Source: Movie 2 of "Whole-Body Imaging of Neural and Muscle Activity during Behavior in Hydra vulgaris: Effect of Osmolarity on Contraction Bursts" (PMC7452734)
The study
The authors image calcium in the neurons or muscle cells of whole, behaving Hydra and score behavior, testing how food, body size, temperature and osmolarity of the medium affect them.

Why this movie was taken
It is an example of muscle imaging in control medium (standard Hydra medium, about 5 mOsm/l), with no test treatment. The transgenic animal expresses the calcium sensor GCaMP6s in every ectodermal muscle (epitheliomuscular) cell; shown in grey, brighter when calcium rises. The muscle processes of this layer run lengthwise along the body. The animal is held between coverslips with a thin spacer (100-200 µm) but can still move. Single panel, wide-field fluorescence under a dissecting microscope, recorded at 2 Hz at room temperature (about 23°C) and sped up 20-fold. The printed clock runs from 0 to 500 s; the file has 301 frames, about 1.7 s apart by that clock. Scale bar 500 µm.

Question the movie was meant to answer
Does calcium in the ectodermal muscle change over time in an unstimulated animal, when and where, and how does this relate to changes in body shape?

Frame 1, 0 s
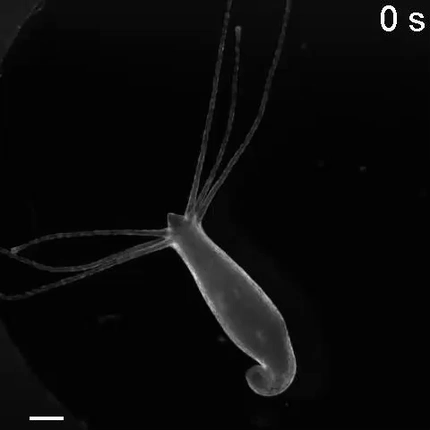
This Hydra is a two-layered tube with a mouth cone (hypostome) ringed by about six tentacles at one end and a narrow peduncle and adhesive foot at the other. Every ectodermal cell is both skin and muscle. Its contractile processes run lengthwise, so when calcium rises and the cells contract together, the column and tentacles shorten. The unlabelled endodermal muscle runs around the circumference and can narrow and lengthen the body, while the fluid-filled gut cavity serves as a hydrostatic skeleton. From other work, contraction bursts are driven by a nerve network, and gap junctions help spread excitation between the epithelial cells. The movie asks whether the ectodermal sheet activates without a stimulus, and whether shape follows.

The sheet now appears to be near resting calcium. GCaMP6s is dim and even along the roughly 3 mm column, with no bright patch or front, and the relaxed muscle leaves the body elongated and the tentacles stretched into long, thin strands. The brighter flanks probably reflect a longer light path through the wall seen edge-on, rather than local activity. The peduncle is curled tightly, which could mean asymmetric muscle tone or simply a posture imposed by the shallow chamber; its signal is not clearly raised, so one frame cannot decide.

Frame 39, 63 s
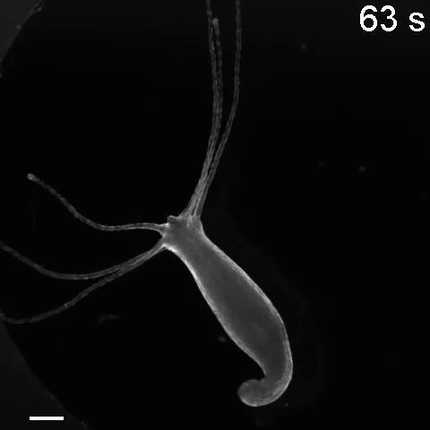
The column stays in its relaxed state, while small parts of the animal move independently. GCaMP6s remains dim and even along the trunk, with no sheet-wide rise, and the column does not shorten, so no contraction burst has begun.

Within one frame interval, between 51 and 53 s, one tentacle buckles into an S and swings its tip toward the mouth side, then slowly straightens over the next 10 s. Its length hardly changes, which points to bending. Its proximal half brightens by roughly a quarter to a half in the same interval, clear of its neighbours, and fades within about 7 s, so this was probably a brief local calcium rise with muscle on one side pulling, although wall seen edge-on in the bend adds some signal. The other tentacles only sway, perhaps passively.

Meanwhile the peduncle slowly opens its tight curl into a looser hook. The posture is therefore not simply fixed by the chamber, and asymmetric tone may be easing, although no matching calcium change is visible. The mouth cone looks lower, either from reshaping or from tilting of the head.

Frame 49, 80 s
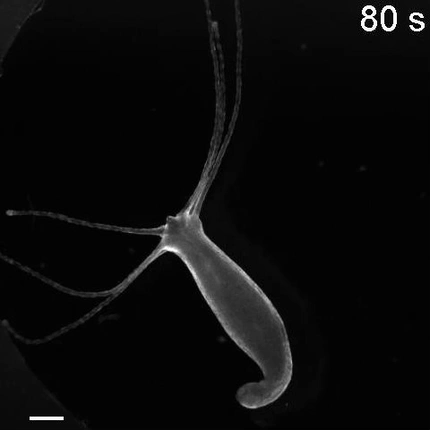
The trunk muscle stays relaxed while individual tentacles keep changing posture. GCaMP6s remains dim along the column, which holds its length and width, so there is still no contraction burst at 80 s.

The tentacle that had buckled loses its remaining bend and ends almost straight. Its length hardly changes, which fits one-sided muscle tone easing rather than the whole tentacle contracting or extending.

A neighbour then fires locally. Within one frame interval, between 71 and 73 s, its proximal stretch bows outward and GCaMP6s roughly doubles there, most strongly along the concave flank. The bowed stretch is still clear of the adjacent tentacle at that moment, so overlap cannot explain the rise. A brighter concave side is what one-sided contraction of lengthwise muscle should give. The bend then relaxes over about 5 s until the two tentacles lie together; only then does overlap add signal.

The peduncle's uncurling has nearly stopped, leaving a loose hook. A tentacle can therefore activate and bend by itself without detectable activation of the trunk sheet.

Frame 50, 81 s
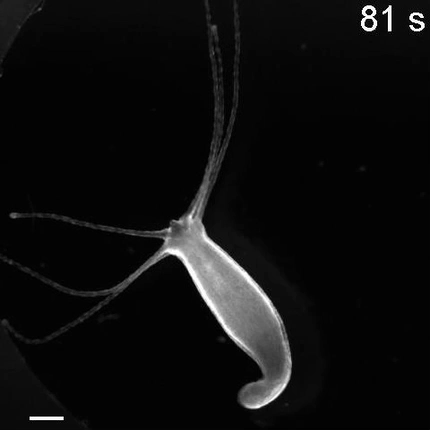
The ectodermal muscle of the trunk has now fired as a sheet, without any applied stimulus. Within one frame interval (about 1.7 s), GCaMP6s roughly doubles along the column on both flanks and across its face, while the tentacles and surroundings stay about as dim, so this is not a change in illumination. The rise is strongest in the upper and middle column, weaker just above the peduncle, and evident again in the peduncle and foot. The mouth cone brightens little. This sampling cannot show where the signal began or which way it spread.

Shortening has only begun: the head moves roughly 0.1 mm footward and carries the tentacle bases with it, while the foot barely moves. Such a small change cannot thicken the wall enough to explain the brightening, so calcium really rose, ahead of most of any shortening. This is probably the first pulse of a contraction burst, triggered by the nerve network and shared through gap junctions, though nerves are unseen here.

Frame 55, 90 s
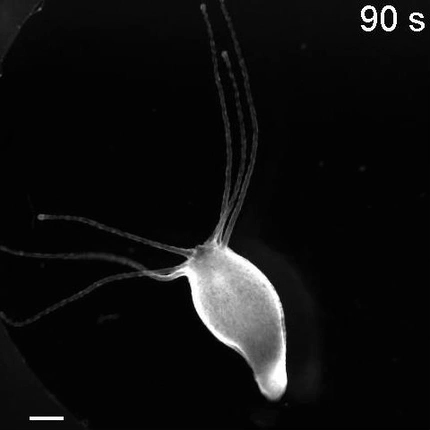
The ectodermal muscle has fired a second sheet-wide pulse, so the event at 81 s was the start of a contraction burst. After the first pulse, GCaMP6s fades gradually until 86-88 s but stays above rest, while the column shortens quickly until about 85 s and then slows. Between 88 and 90 s calcium jumps again, above its first level and strongest in the peduncle and foot, and shortening resumes.

Along its axis, the column has lost about a quarter of its 81 s length and become visibly stouter, as expected when lengthwise muscle pulls on a fluid-filled tube. It does not relengthen between pulses, so successive pulses appear to ratchet it shorter. Crowded tissue may add some brightness, but not the abrupt jump.

The peduncle hook straightens mostly between pulses, probably as tension pulls it into line. The tentacles stay dim and keep their length; bends near two bases are probably slack from the retreating head. The activation is thus largely confined to the column and foot.

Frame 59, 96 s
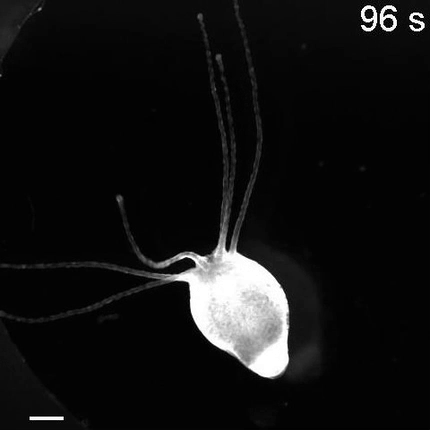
The contraction burst continues with a third sheet-wide pulse. The second pulse keeps climbing until 91 s and eases only slightly by 93 s, while the column shortens and the foot brightens further. Calcium then jumps again between 93 and 95 s, about 5 s after the second pulse began instead of roughly 8 s, so each pulse now begins before the muscle has recovered. The flanks, upper column and foot near saturation, which hides their true peak; packing of the shortened cells probably adds signal, but shape changes too little to explain the jump. The mouth cone and lower column face stay dimmer.

The column loses about another 15% of its length by 95 s and becomes a stout barrel. The foot now moves headward, so it is not firmly anchored.

Between 93 and 95 s, one tentacle snaps into an S, tip toward the mouth side. Its calcium rises little beyond the base, so local muscle pull or buckling could explain it. The others stay extended, keeping the burst mainly in the trunk.

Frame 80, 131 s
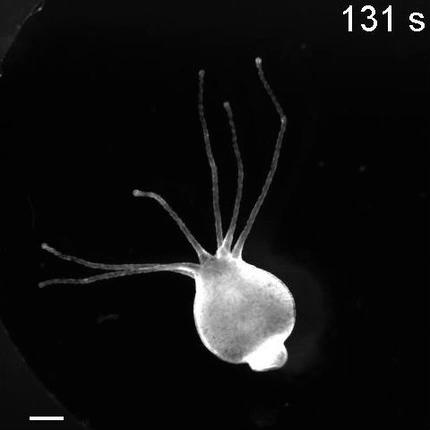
The contraction burst runs on as a regular train of pulses and passes its peak. GCaMP6s over the trunk face jumps again near 100, 105, 110, 113, 118, 123 and 128 s, roughly every 3-5 s, and only partly decays between jumps. Pulse height is greatest around 105-113 s, then both peaks and troughs decline to 131 s. The column pulls into a near-sphere about 2 mm long by 103 s and stays near its shortest until about 118 s. Successive pulses therefore hold the ball by not letting calcium return to rest, although packed cells must also brighten the wall. As the pulses weaken, the animal lengthens by only about 5%, so relaxation is slow.

The peduncle stays saturated while a constriction appears above it and the foot re-emerges as a knob with a dimmer tip, so recovery differs along the body.

The S-shaped tentacle straightens by 103 s. The tentacles then shorten slowly, by roughly a quarter where both ends are visible, mostly after 108 s. They show little of the trunk's jumps until about 123-128 s, when faint rises appear in step with it, so they are only beginning to be recruited.

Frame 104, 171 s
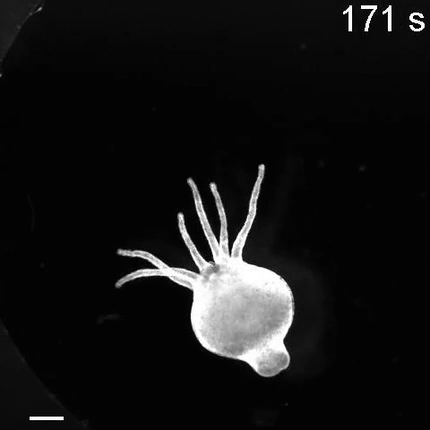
The burst pauses, then picks up again and recruits the tentacles. After a pulse at 133 s, GCaMP6s falls for about 7 s to its lowest level since 88 s. It then jumps at 141 s and pulses again near 145, 150, 155, 160, 165 and 171 s, a spacing of about 5 s. The trunk slims slightly until about 150 s, then widens by nearly 10% by 171 s, so this renewed train again contracts the ball.

The tentacles brighten and shorten as it proceeds. Most lose about half their length by 171 s and become thicker, so this is shortening rather than slack. Their calcium jumps at the same frames as the trunk's, which suggests a shared drive, although the size of response differs. One tentacle beside the mouth cone shortens abruptly and brightens with the 141-145 s pulses, whereas the longest does most of its shortening after 158 s. That staggering suggests local gating of a common signal; packing of the shortened cells also adds brightness. Separate neuron subsets for tentacles, body column and peduncle are known (PMC8144215), but no nerves are seen here.

Meanwhile the foot and peduncle lose their saturation, so the lower end responds less as the head end joins in.

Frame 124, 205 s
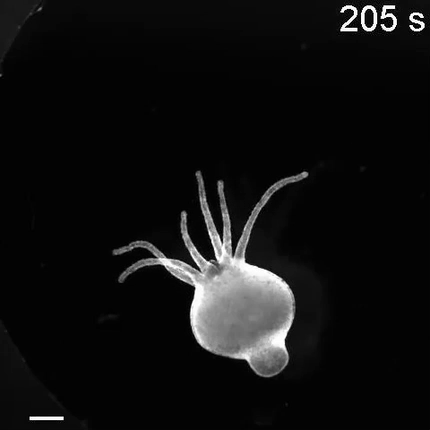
The burst continues but slows. GCaMP6s jumps over the trunk near 176, 181, 186, 193 and 200 s, so the spacing stretches from about 5 s to nearly 7 s. The peaks fall after 186 s, and the troughs deepen throughout; the dim trunk at 205 s is such a trough, between pulses. The ball hardly changes shape as the signal swings up and down by about a fifth, so cell packing cannot produce the swings: calcium is rising and falling in muscle that stays short. Relaxation is evidently too slow for the column to lengthen between pulses.

The tentacles flicker in step with the trunk but stop shortening, and the longest begins to recover. After 193 s it lengthens by roughly 15-20%, thins, dims and arcs away from its neighbours, which fits falling muscle tone with slightly uneven relaxation across its width. The others change length little, so recovery is staggered too.

The foot rounds out and its face dims further, while the narrow zone above it stays bright, probably partly from crowded or folded wall.

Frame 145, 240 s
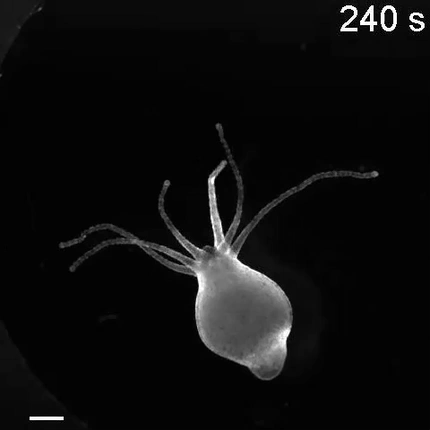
The burst ends and the column begins to re-extend. Three last trunk pulses come near 206, 213 and 220 s, about 7 s apart, each shared by the tentacles. None follows: GCaMP6s then falls smoothly over the trunk. Shape barely changes until about 233 s, after which the column lengthens by roughly 7% and narrows similarly by 240 s. Calcium again leads shape. From 81 s the burst has lasted about 140 s, with about 26 pulses.

Extension begins at the head end, where the upper column narrows into a neck; endodermal circular muscle, unseen here, may be squeezing gut fluid headward, although in other work both layers are active together during contractions (PMC8324302), so elastic recoil is also possible. The foot merges back as the constriction shallows, though one flank above it stays bright, from folded wall or lingering local activity.

Most tentacles lengthen by about half and become thinner and dimmer, mainly after 223 s. Against this trend, one tentacle beside the mouth cone brightens sharply, shortens and buckles within one frame interval, between 233 and 235 s, mostly in its proximal part. Its tip had just met its neighbour's, so contact may have triggered it, but the trunk and the other tentacles keep dimming: a local contraction.

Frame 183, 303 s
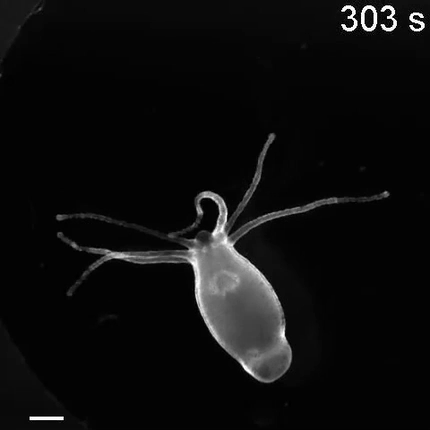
The trunk and tentacles finish relaxing, then a second burst begins at 298 s. Between 240 and about 271 s the column lengthens by roughly another 20%, and GCaMP6s falls along the neck and flanks before shape holds. The tentacle that had contracted alone dims by 250 s and nearly doubles in length by 281 s, so its activity was brief and reversible.

Meanwhile a small group of cells in the upper column starts something new: a bright spot at 250 s grows into a patch, then a ring with a dimmer centre by about 283 s, nearly 0.4 mm across by 298 s. This is probably a slow calcium wave, a few µm/s, passing between epithelial cells as the first ones recover; gap junctions could carry it. A second small spot beside the crease above the foot brightens abruptly at 273-275 s and spreads into an arc, so such local events are not confined to one site. Shifting gut contents explain spreading rings less well.

Between 296 and 298 s the whole trunk brightens about 1.6-fold, with four tentacles brightening and shortening in the same interval; a fifth recoils and curls by 300 s. Calcium then decays as the column shortens by about 8% by 303 s. This first pulse is weaker than the one at 81 s, and it lights the whole sheet at once rather than spreading from the ring.

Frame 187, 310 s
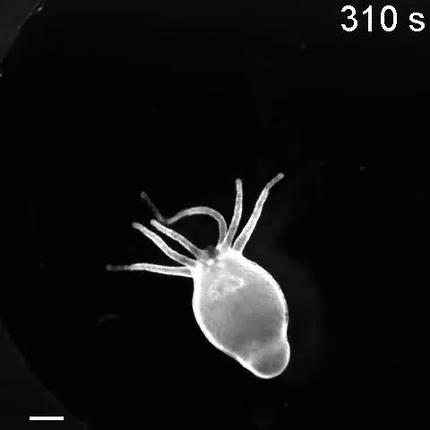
The second burst gathers strength, with trunk and tentacles activated together. After its opening pulse at 298 s, GCaMP6s jumps between 303 and 305 s in the upper column, flanks and most tentacles, eases until 308 s, then jumps higher by 310 s. Three pulses about 7 and then 5 s apart resemble the start of the first burst, which suggests a related rhythm. The tentacle beside the mouth cone that had stayed dim at 298 s shortens with the 305 s pulse. Most tentacles shorten by a third or more with that pulse, pause as the signal falls, then shorten again, ending roughly half as long. The column loses about 10% and widens, mostly with the 310 s pulse.

The first burst opened with the tentacles extended, so their coupling to the trunk is variable, probably through the nerve network. One tentacle partly escapes: its thin distal half stays dim and it uncurls without clearly shortening.

The mouth cone and lower column face respond least. The ring is squeezed and distorted with the wall, but no front spreads from it, so a trigger role remains unsupported.

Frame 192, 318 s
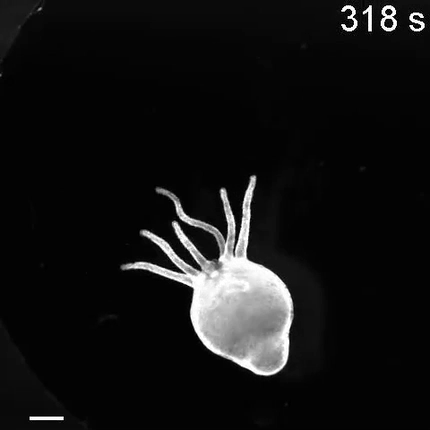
The second contraction has become a repeating burst: GCaMP6s jumps across the trunk again at 313 s and 318 s, easing at 311 s and 315-316 s. With the earlier pulses, the spacing is now roughly 3-5 s, near the limit of this sampling. The column shortens mainly with each pulse and holds almost steady between them, losing about another 10% and widening, so the sheet ratchets shorter as in the first burst. The peduncle and foot brighten by 318 s, and the constriction above them deepens.

The tentacle that had escaped is now recruited. It straightens at 311-313 s, its dim distal half brightens progressively, and it is roughly 15% shorter by 318 s. A neighbour's dim tip also brightens, so distal muscle activates late, perhaps through slower spread from the base. The other tentacles, already short, change length little.

The ring flattens with the contracting wall and still launches no visible front, so these pulses probably arise elsewhere, presumably from the nerve network.

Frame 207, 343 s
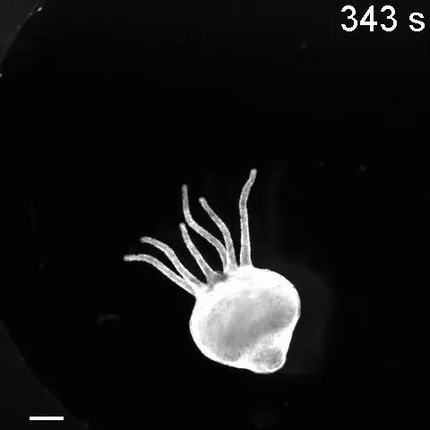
The second burst reaches its peak and holds the trunk short while several tentacles begin to recover. After the 318 s pulse, GCaMP6s stays on a high plateau to 328 s without clear dips; pulses may be too close together, or too near saturation, to separate at this sampling. It then jumps at 330 and 333 s, its highest levels in this burst, declines to 341 s, and jumps once more at 343 s. The trunk shortens slightly and widens by about 10% across the interval, with no re-extension between pulses. The foot knob is partly drawn into the body below a bright band, where crowded or folded wall may add signal.

The tentacles stay bright until about 336 s, then most dim and thin, and the two farthest to one side of the head lengthen by roughly 15%. The late-recruited one swings straighter by 323 s without clear further shortening. They begin to relax while the trunk is still strongly active, whereas in the first burst they contracted after the trunk had shortened, so the balance of drive to the two regions is probably set separately.

The ring disappears into the saturated wall, so its fate is unknown.

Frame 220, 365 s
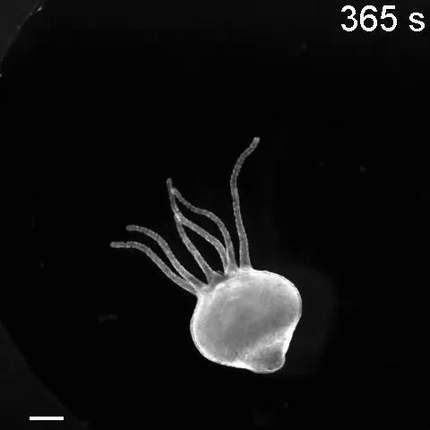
The second burst is winding down: trunk calcium falls in steps, each interrupted by a weaker pulse, while the column stays contracted. GCaMP6s jumps near 346, 350, 355 and 360 s, about 3-5 s apart, but peaks and troughs both decline, and by 365 s most of the upper column's saturation is gone. The ball's outline barely changes through these swings, so less crowding cannot explain the dimming. As in the first burst, re-extension lags calcium, probably because the muscle relaxes slowly or the unseen endodermal circular muscle is not yet pushing fluid.

The tentacles still flicker in step with the trunk, yet they recover ahead of it. They dim, thin and lengthen, slowly until about 350 s and then faster; the longest gains roughly 30%, the two farthest to one side less. Shared pulses with earlier lengthening suggest that the tentacles receive the same rhythm but relax sooner or are driven less. One tentacle bows as it extends and its tip reaches its neighbour, so uneven tone or contact probably shapes it.

The foot dims but stays partly tucked in, below a bright flank. No ring reappears in the unsaturated upper wall, so the local wave has probably faded or moved out of view.

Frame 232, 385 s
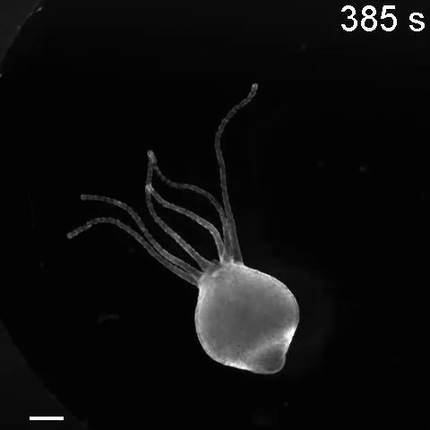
The second burst fires a last small pulse at 368 s and ends, so it lasted about 70 s, half as long as the first. GCaMP6s then falls steadily across the trunk face and upper flanks without another rebound. The ball first holds its outline, then its shoulders begin to slope from about 378 s, and by 385 s the column is roughly 10% longer and slightly narrower. Calcium again leads shape, and the column re-extends from the head end as it did after the first burst. The tentacle bases also draw closer together, so the head end is narrowing, possibly because endodermal circular muscle is squeezing as ectodermal tension drops.

The tentacles keep relaxing: most dim and thin, and the longest and the two outer ones lengthen by roughly 40-50%. The middle ones bow further while still meeting near their tips, perhaps because contact or adhesion restrains them.

The foot's face dims but stays tucked in, with bright flanks above it, so the lower end re-extends last; folded wall or residual activity could explain that brightness.

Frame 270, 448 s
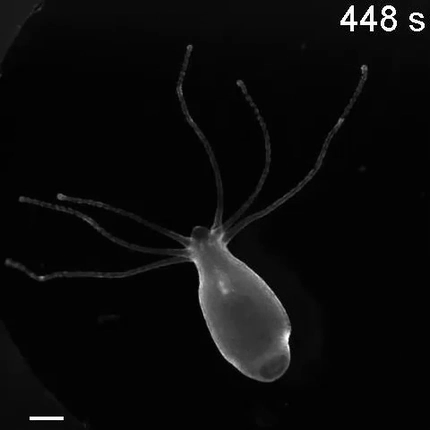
The trunk relaxes from the second burst and re-extends without a new pulse. GCaMP6s falls steadily over the column, which lengthens by roughly a quarter to a third and narrows by about a quarter, quickly until about 406 s and then more slowly. A neck forms first and the dim mouth cone re-emerges, again consistent with circular muscle squeezing gut fluid along the axis. The foot end lags: one bright flank fades while the other shrinks to a bright notch, which now looks more like folded wall.

The tentacles dim, lengthen and fan out. The middle ones separate by 395 s, so any adhesion was weak, and the longest swings away from its neighbours between 416 and 426 s, probably by local bending.

A small patch reappears in the upper column at the earlier ring's site, faint from about 400 s. It stays modest for 40 s, then flares and elongates between 445 and 450 s while the surrounding wall keeps dimming. So abrupt a rise fits renewed local calcium activity, although it has not become a ring and gut contents seen through the wall are not excluded.

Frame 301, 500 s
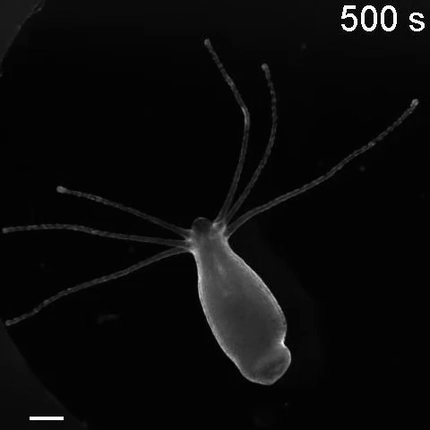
The trunk finishes the interval in slow recovery, with no third burst and no isolated trunk pulse. GCaMP6s dims slightly and the column lengthens by only about 5%, to roughly 2.7 mm, still stouter than at the start. The notch above the foot loses its brightness while the crease persists, so lingering local calcium may have contributed after all, although unfolding would also dim it.

The upper-column patch fades from about 453 to 463 s while the surrounding wall changes little, leaving only faint traces later. A rise and fall within about 15 s favours brief local calcium activity, though shifting gut contents remain possible.

The tentacles stay long and dim but bend out of step: one beside the mouth cone kinks at 458-461 s, another around 465 s, its neighbour at about 470-483 s and a fourth from about 488 s, probably through local muscle pull.

Overall, the sheet fired two bursts without an applied stimulus, at 81-220 s and 298-368 s, each a train of pulses seconds apart. Calcium rose ahead of shortening, later pulses held the body short, and re-extension followed the last pulse.

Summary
Hydra's ectodermal cells are both skin and lengthwise muscle around a fluid-filled gut. When their calcium rises together, the column shortens and widens. At rest (0-80 s) GCaMP6s was dim and the body long, while single tentacles bent, one with a clear local calcium rise at 73 s, and the peduncle partly uncurled. At 81 s the trunk sheet brightened within one frame interval. This opened a burst of about 26 pulses lasting to 220 s, mostly 3-5 s apart, slowing to about 7 s. The first pulses ratcheted the column into a near-sphere by 103 s; later ones held it short. The tentacles stayed extended at first, then brightened in step with the trunk from 141 s and shortened by about half. After the last pulse calcium fell and the column re-extended from the head end.

A local ring of signal grew in the upper column from 250 s, and a second spot above the foot spread from 273 s. At 298 s a second burst activated the trunk and most tentacles together. It had at least 13 pulses, peaked at 330-333 s and ended at 368 s. The tentacles recovered first, then the trunk from about 378 s. By 500 s the animal was dim and mostly re-extended. Nerve drive, gap-junction spread and endodermal squeezing fit these events but were not seen.

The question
Yes: ectodermal calcium changes without an applied stimulus, in two pulsed bursts at 81-220 and 298-368 s. The blue excitation light is a caveat, because it can excite neurons near the Hydra head and promote contraction (PMC8144215). The movie answers when and where clearly at the level of body regions: trunk and foot first, with tentacles joining late in the first burst and at the start of the second, while the mouth cone responds least. Compare 80, 81, 90, 298 and 343 s. It answers the link to shape well: calcium rises ahead of stepwise shortening, pulses continue while a short body barely changes shape, and re-extension follows the last pulse by about 10 s. The evidence remains partly correlational, since crowded tissue adds brightness, saturation hides peaks and closely spaced pulses may merge. Origin and spread are unresolved at this sampling; other work reports spread from foot to mouth (PMC8324302). One animal cannot establish a typical rate.

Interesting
1. Tentacle muscle couples variably to the trunk. Tentacles stayed extended at 90 s, pulsed with the trunk from 141 s and joined the second burst from 298 s, while single tentacles fired alone at 73 and 235 s. This suggests a shared rhythm gated separately for each region; separate tentacle, body and peduncle neuron subsets are known (PMC8144215). The timing is clear; the mechanism is a guess. Test: image nerves and muscle together, then ablate neurons at the tentacle bases.

2. A patch in the upper column became a hollow ring (250-298 s), another spot spread above the foot, and a patch returned at the first site (about 400-463 s). These could be slow calcium waves between epithelial cells. My confidence is moderate, because gut contents could contribute. The sheet-wide pulse at 298 s did not spread visibly from the ring. Test: confocal imaging with a second, calcium-insensitive label, in fasted animals, with and without gap-junction block.

3. Re-extension began at the head end after both bursts, and a crease above the foot persisted at 500 s. Endodermal circular muscle may activate head-first, or the foot may relax more slowly. The order is clear, but the chamber may contribute to it. Test: two-colour calcium imaging of both layers in a deeper chamber.

